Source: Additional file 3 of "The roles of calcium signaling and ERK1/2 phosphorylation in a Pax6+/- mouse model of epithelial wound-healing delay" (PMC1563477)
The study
The authors grow primary corneal epithelial cells from Pax6+/+ and Pax6+/- mice as monolayers, wound them mechanically, and test what Pax6 dosage, calcium and ERK1/2 signalling do in the wound response.

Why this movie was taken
It is the thapsigargin condition in a set that also includes wounding in control and calcium-free medium. The cells are Pax6+/+, treated with 1 µM thapsigargin, which inhibits the calcium pump of the endoplasmic reticulum and is used to deplete intracellular calcium stores. They are loaded with Fluo-3, a dye that reports intracellular calcium. Single panel in false colour: red is the highest calcium, blue/violet the lowest; the white in the frames is not explained. Wide-field fluorescence, 10x objective; the wound is roughly circular, made with a needle. The video covers 2 min in 45 frames; the methods give 2 s between images, which does not match exactly. No clock or scale bar is visible in the frames supplied, and the frame of wounding is not stated.

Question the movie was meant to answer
With thapsigargin present, does intracellular calcium change after wounding, and if so when and where in the cell sheet?

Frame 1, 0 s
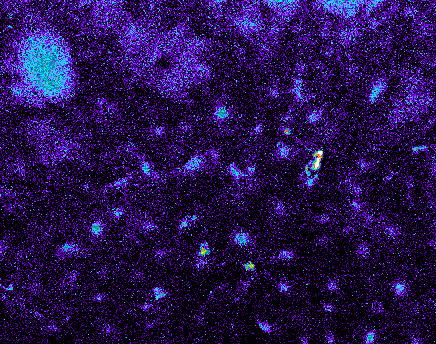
These corneal epithelial cells form a monolayer that keeps cytosolic calcium very low: plasma-membrane pumps export it, and SERCA pumps load it into the endoplasmic reticulum (ER). In other epithelia, wounding lets calcium in through torn membranes, while ATP from damaged cells and signals through gap junctions carry the response outward. ATP can open calcium-permeable P2X channels, or act through P2Y receptors and IP3 to release ER calcium. Thapsigargin blocks SERCA, so the ER leaks empty; a calcium rise after wounding would then point mainly to entry from outside, and a lost or smaller one to a need for stores.

The sheet looks at rest and not yet wounded: Fluo-3 is dim nearly everywhere, with no cleared hole and no ring of high-calcium cells. Scattered small patches, probably cell bodies or perinuclear regions, stand slightly above background, so cell borders cannot be traced. A few spots are much brighter, one extremely so; these may be stressed or dying cells, or trapped dye. The broad hazy patches are probably out-of-focus material. Any calcium rise caused by store leakage has probably been cleared already, but Fluo-3 brightness also depends on dye loading, so one frame cannot show that the stores are empty.

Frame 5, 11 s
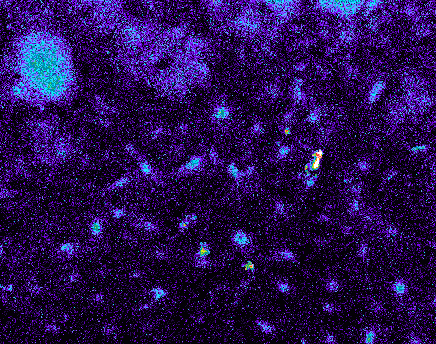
The monolayer did not visibly change over these 11 s: the same cells stay dim, no wound opens, and no cell or group of cells shows a Fluo-3 rise beyond frame-to-frame flicker. Cytosolic calcium therefore seems to be at a steady level, with entry and leak balanced by export across the plasma membrane.

In other cells, emptying the ER opens store-operated channels such as Orai, so with SERCA blocked this balance probably rests on the plasma-membrane pumps. That could hold calcium above its normal resting level, but Fluo-3 intensity alone cannot tell us. The lack of spontaneous calcium spikes fits empty stores, though unstimulated cells with full stores could be just as quiet.

The brightest spots hold their place and intensity, which favours dying cells or trapped dye over active signalling. This stretch gives a stable baseline for judging any later wound response.

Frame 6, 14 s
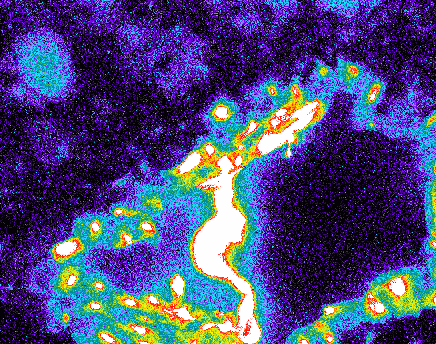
The sheet has just been wounded, and cells along the tear have raised cytosolic calcium within about 3 s despite thapsigargin. Cells are gone from a large dark area, and the long, folded, saturated band across it is probably a rolled-up strip of torn epithelium, its brightness due partly to piled-up cells as well as calcium flooding.

At the margin, several cells that were faint at 11 s stay in place but now saturate Fluo-3, so their signal reflects a calcium rise rather than displacement. Cells farther out remain dim and the hazy patches are unchanged, which rules out a general jump in detection. The response is so far confined to a narrow rim.

If the stores are indeed empty, this calcium probably enters from outside, through torn membranes, stretch-activated channels or ATP-gated P2X channels. This frame cannot separate these routes, nor show whether a wave will spread outward.

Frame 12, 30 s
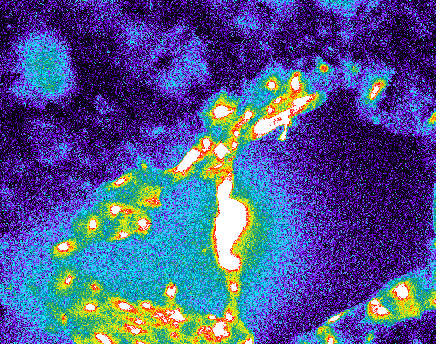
The wound edge keeps its high calcium for the next 16 s, but the response recruits only the nearest neighbours. Most rim cells still saturate or nearly saturate Fluo-3, although a few on the left and lower margins dim, probably through calcium export or dye loss. Two neighbouring cells just behind the left margin, faint or only partly raised at 14 s, brighten steadily until about 24 to 30 s, one to saturation, so recruitment there is staggered. Sheet within a few cell widths of the rim gains only a faint, smooth haze, a few percent of the display range.

In the companion control, with stores working, wounding sends a wave that raises Fluo-3 across more than half of the field by the same time. A rise that stays at the edge here therefore fits loss of a store-dependent relay. In mouse corneal epithelial cells, 1 µM thapsigargin cut the number of cells joining the wave from about nine to one after single-cell membrane damage (PMC11023258).

The diffuse glow spreading from the torn strip is probably not a calcium wave: it crosses cell-free space smoothly and ignores cell outlines. Ruptured cells are probably leaking Fluo-3 into calcium-rich medium, though out-of-focus light may add to it. The glow could mask small rises beneath it and may account for the haze.

Margin cells shift outward while the folded strip straightens and narrows, suggesting that tension in the sheet is pulling it taut. Elastic recoil seems likelier than migration this early.

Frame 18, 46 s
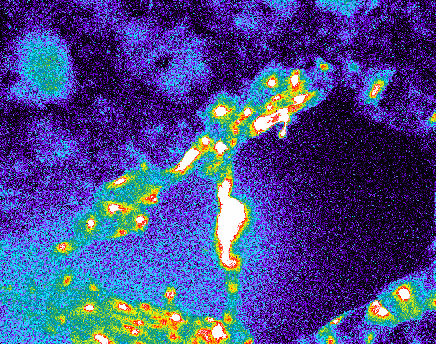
The torn edge continues to lose Fluo-3 signal, while the response still does not spread into the sheet. The saturated area shrinks everywhere along the rim: by nearly half on the lower margin, by about two fifths on the left, and by about a quarter in the upper cluster and in the pair on the lower right margin. Part of this is fading glow, yet the upper and lower right cells lie farther from it and still dim. Dim areas far from the wound do not fade and even creep up slightly, so bleaching is an unlikely main cause. With SERCA blocked, these cells probably clear calcium through plasma-membrane pumps and exchangers, with mitochondrial uptake possible; damaged cells may simply be losing dye.

The glow thins around the torn strip and over the cell-free wound, while strengthening by about a third over the sheet at the lower far left. That supports leaked dye diffusing and drifting with the medium, and weakens the out-of-focus explanation. The strip's saturated area falls by about a third as it narrows further, consistent with loss of contents as well as continued tension.

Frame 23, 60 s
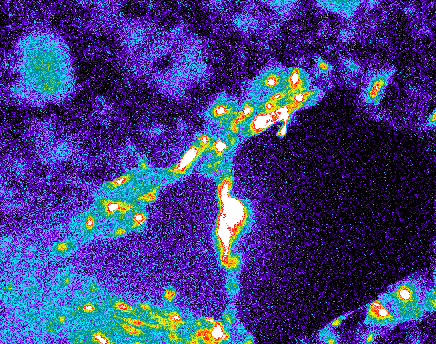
The rim cells continue their slow, uneven recovery, and no strong calcium wave has entered the sheet about 45 s after wounding. Fluo-3 signal falls fastest along the lower margin, where saturated area drops by over two fifths, and more slowly in the upper cluster, by about 15 percent. The pair on the lower right margin also declines, losing about a quarter of its saturated area. Cells probably differ in how badly their membranes were torn or how well they export calcium. Falling signal without SERCA is compatible with plasma-membrane export, but dye loss remains an alternative. Distant sheet stays within a few percent of its starting brightness on the display scale, making a delayed wave less likely.

The torn strip now drops out of saturation inside its lower part from about 55 s, showing a real loss of signal there. The glow over the wound fades in parallel and now thins at the far left too, as expected if ruptured cells are running out of dye to leak and the released dye is dispersing.

The lower margin has almost stopped moving, but the left margin still creeps outward at about a third to a half of its first speed. Recoil of the sheet is therefore slowing rather than finished.

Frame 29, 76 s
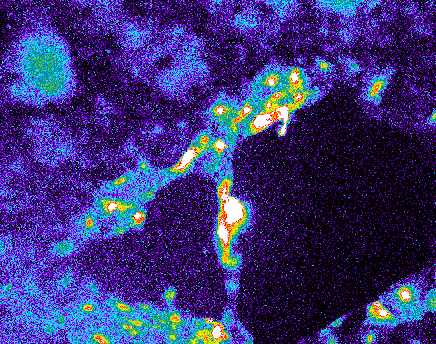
The rim cells keep losing Fluo-3 signal slowly about a minute after wounding, and calcium remains strongly raised in only part of the torn edge. Along the left and lower margins many cells drop out of saturation or fade gradually, without any sudden step or second rise. The largest upper-margin cells and the lower right pair keep saturated cores, but these shrink, by about a tenth in the upper cluster and a quarter in the pair. Recovery is therefore patchy in rate, not absent in these cells. Their slower fall could mean continued entry, perhaps through unsealed membranes or store-operated channels, partly offsetting plasma-membrane export; saturation also hides some of the fall.

The torn strip loses more signal, its saturated region narrowing to a rounded mass and a smaller patch beside it, while the thread tethering it to the lower edge fades. This suggests continuing dye loss from damaged cells.

The leaked-dye glow thins over the wound and, less completely, over the sheet at the far left. So far it uncovers only faint cells there, none as bright as the rim. Together with the lack of any strong rise in distant cells, this strengthens the view that the main response stayed at the margin.

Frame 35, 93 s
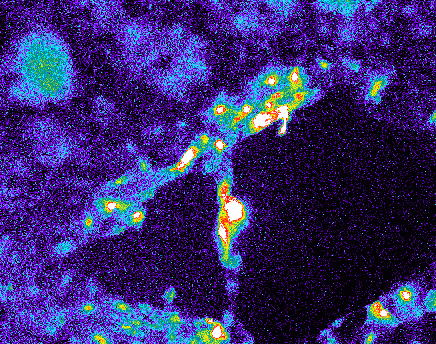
The rim cells continue to lose Fluo-3 signal gradually, with no second rise and no spread into the sheet about 80 s after wounding. Weaker cells on the left margin fade further, as does an isolated cell at the upper right edge, which lies away from the leaked dye, so thinning glow cannot explain all the dimming. On the lower margin the glow fades too, so the true fall inside those cells is probably smaller than it looks.

The cells with the strongest signal, in the upper cluster and the lower right pair, still hold saturated cores. Recovery is therefore still uneven, and with SERCA blocked it probably depends mainly on plasma-membrane export, although dye loss from damaged cells would look similar.

The torn strip keeps losing signal, mostly from its lower part and tether, which fits continued leakage. The wound margin itself does not advance, so closure has not visibly begun.

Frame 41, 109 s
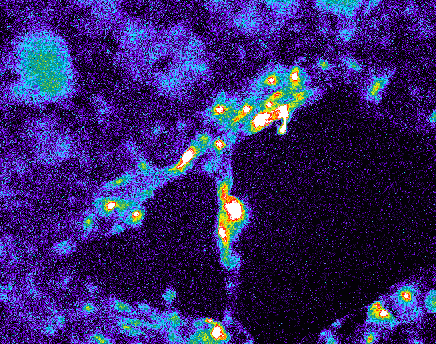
The rim cells continue their slow loss of Fluo-3 signal, including the strong responders. The saturated cores of the lower right pair shrink by about a third, one of them to a small spot, while the upper cluster loses only a little and the process jutting from it into the wound stays saturated. Weaker cells on the left and lower margins fade a little more. The torn strip's smaller saturated patch shrinks, consistent with further dye loss.

No rim cell shows a second rise or an oscillation, and distant cells show no strong response. In other cells, repeated calcium spikes often depend on refilling the ER, but a smooth decline is not evidence of SERCA block here: almost all cells in the companion control, whose stores should refill, also rise once and then fade. Plasma-membrane export, or membrane damage followed by dye leakage, would give the same decay. About 95 s after wounding, the response remains an early rise at the edge with incomplete recovery, which in the control becomes a wave through the sheet.

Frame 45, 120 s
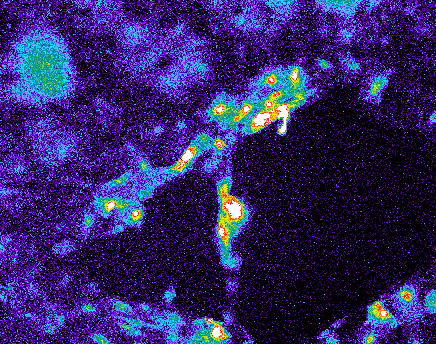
The rim cells are still recovering, more slowly than at first, as the movie ends about 105 s after wounding. The lower right pair loses about half of its small remaining saturated area, and the isolated upper-right cell keeps fading, whereas the upper cluster falls by only about a tenth and keeps saturated cores. The cell at the far left of the margin is now at or slightly below its pre-wound signal. The torn strip's smaller saturated patch still shrinks, consistent with dye loss.

This spread from full recovery to near-steady high signal could reflect how far residual calcium entry offsets plasma-membrane export in each cell, though dying cells or trapped dye could explain the brightest ones.

Distant cells show no strong response and the margin does not advance. With thapsigargin present, then, calcium still rises promptly after wounding, mainly at the torn edge. The companion movies help place this: in calcium-free medium edge cells show no such strong rise but a weak wave still travels, while the control shows both. Together they suggest that calcium entering from outside drives the edge response and that stores support its spread, with one movie seen for each condition.

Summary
The corneal epithelial sheet normally keeps cytosolic calcium low by plasma-membrane export and SERCA loading of the ER; thapsigargin blocks SERCA, so stores should be depleted, though the movie cannot verify this. Fluo-3 stayed low and steady in most cells from 0 to 11 s. By 14 s the sheet had been torn, and cells within a few rows of the edge had brightened sharply, many apparently saturating the display. Two neighbours just behind the left margin joined over the next 10 to 15 s, but no strong wave crossed the sheet; beyond the rim there was only a faint, smooth brightening of a few percent of the display range. A glow around the torn strip spread, then cleared from the wound by about 93 s but lingered weakly over the sheet at the far left; it was probably dye leaking from ruptured cells. Rim cells lost signal unevenly from soon after the wound to the end, with no second rise or oscillation; by 120 s some were near their starting level while others kept bright cores. Plasma-membrane export probably drove part of this recovery, with dye loss the main alternative. The margin recoiled fastest at first, kept creeping outward on the left, and did not close.

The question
Yes: with thapsigargin present, intracellular calcium rises after wounding. The rise appears between 11 and 14 s, in cells at and just behind the wound edge, and declines slowly and incompletely through 120 s. The 0 and 14 s frames show the onset best, because cells that stayed in place went from faint to saturated; 60, 93 and 120 s show the uneven decline. Distant cells show no strong rise, though a very small one cannot be separated from leaked-dye glow. The movie therefore answers whether, when and where clearly at the edge, but less surely beneath the glow at lower left.

The companion movies suggest what is missing. In the control, the raised region grew from about a fifth of the field at wounding to more than half within about 16 s and over three quarters within 40 s; here the affected part of the upper sheet barely grew, then shrank. In calcium-free medium the edge rise was absent but a weak wave travelled. This fits entry from outside at the edge and a store-dependent relay into the sheet, as does the loss of spread with thapsigargin in mouse corneal epithelial cells after single-cell damage (PMC11023258), although there calcium-free medium had little effect on the wave. Wound size and dye loading differ between the movies, so this comparison is not quantitative.

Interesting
1. Neighbouring rim cells recover differently: the cell at the far left of the margin is back to its pre-wound signal by about 109 s, while others nearby keep saturated cores to 120 s. Membrane resealing or export capacity may differ. The difference is clear, its cause uncertain. A membrane-impermeant dye with a ratiometric calcium indicator would separate damage, dye loss and export.

2. One left-margin cell, slightly back from the edge, is only slightly raised at 14 s, brightens steadily to a peak at about 30 to 45 s and fades by 76 s; a neighbour does the same more weakly. They may have received a short-range signal, such as ATP or gap-junction messengers, although leaked dye or stretch could contribute. I am fairly sure of the delay. Apyrase, P2X blockers or gap-junction blockers, with faster imaging, would test it.

3. The torn strip straightens and the margin shifts outward, fastest in the first 16 s. The lower margin has nearly stopped by 60 s, while the left margin creeps on to the end, suggesting that the sheet carries tension. I am confident of the movement, less of its cause. Blebbistatin pretreatment or laser cuts would test actomyosin tension, and stretch-channel blockers any link to calcium entry.

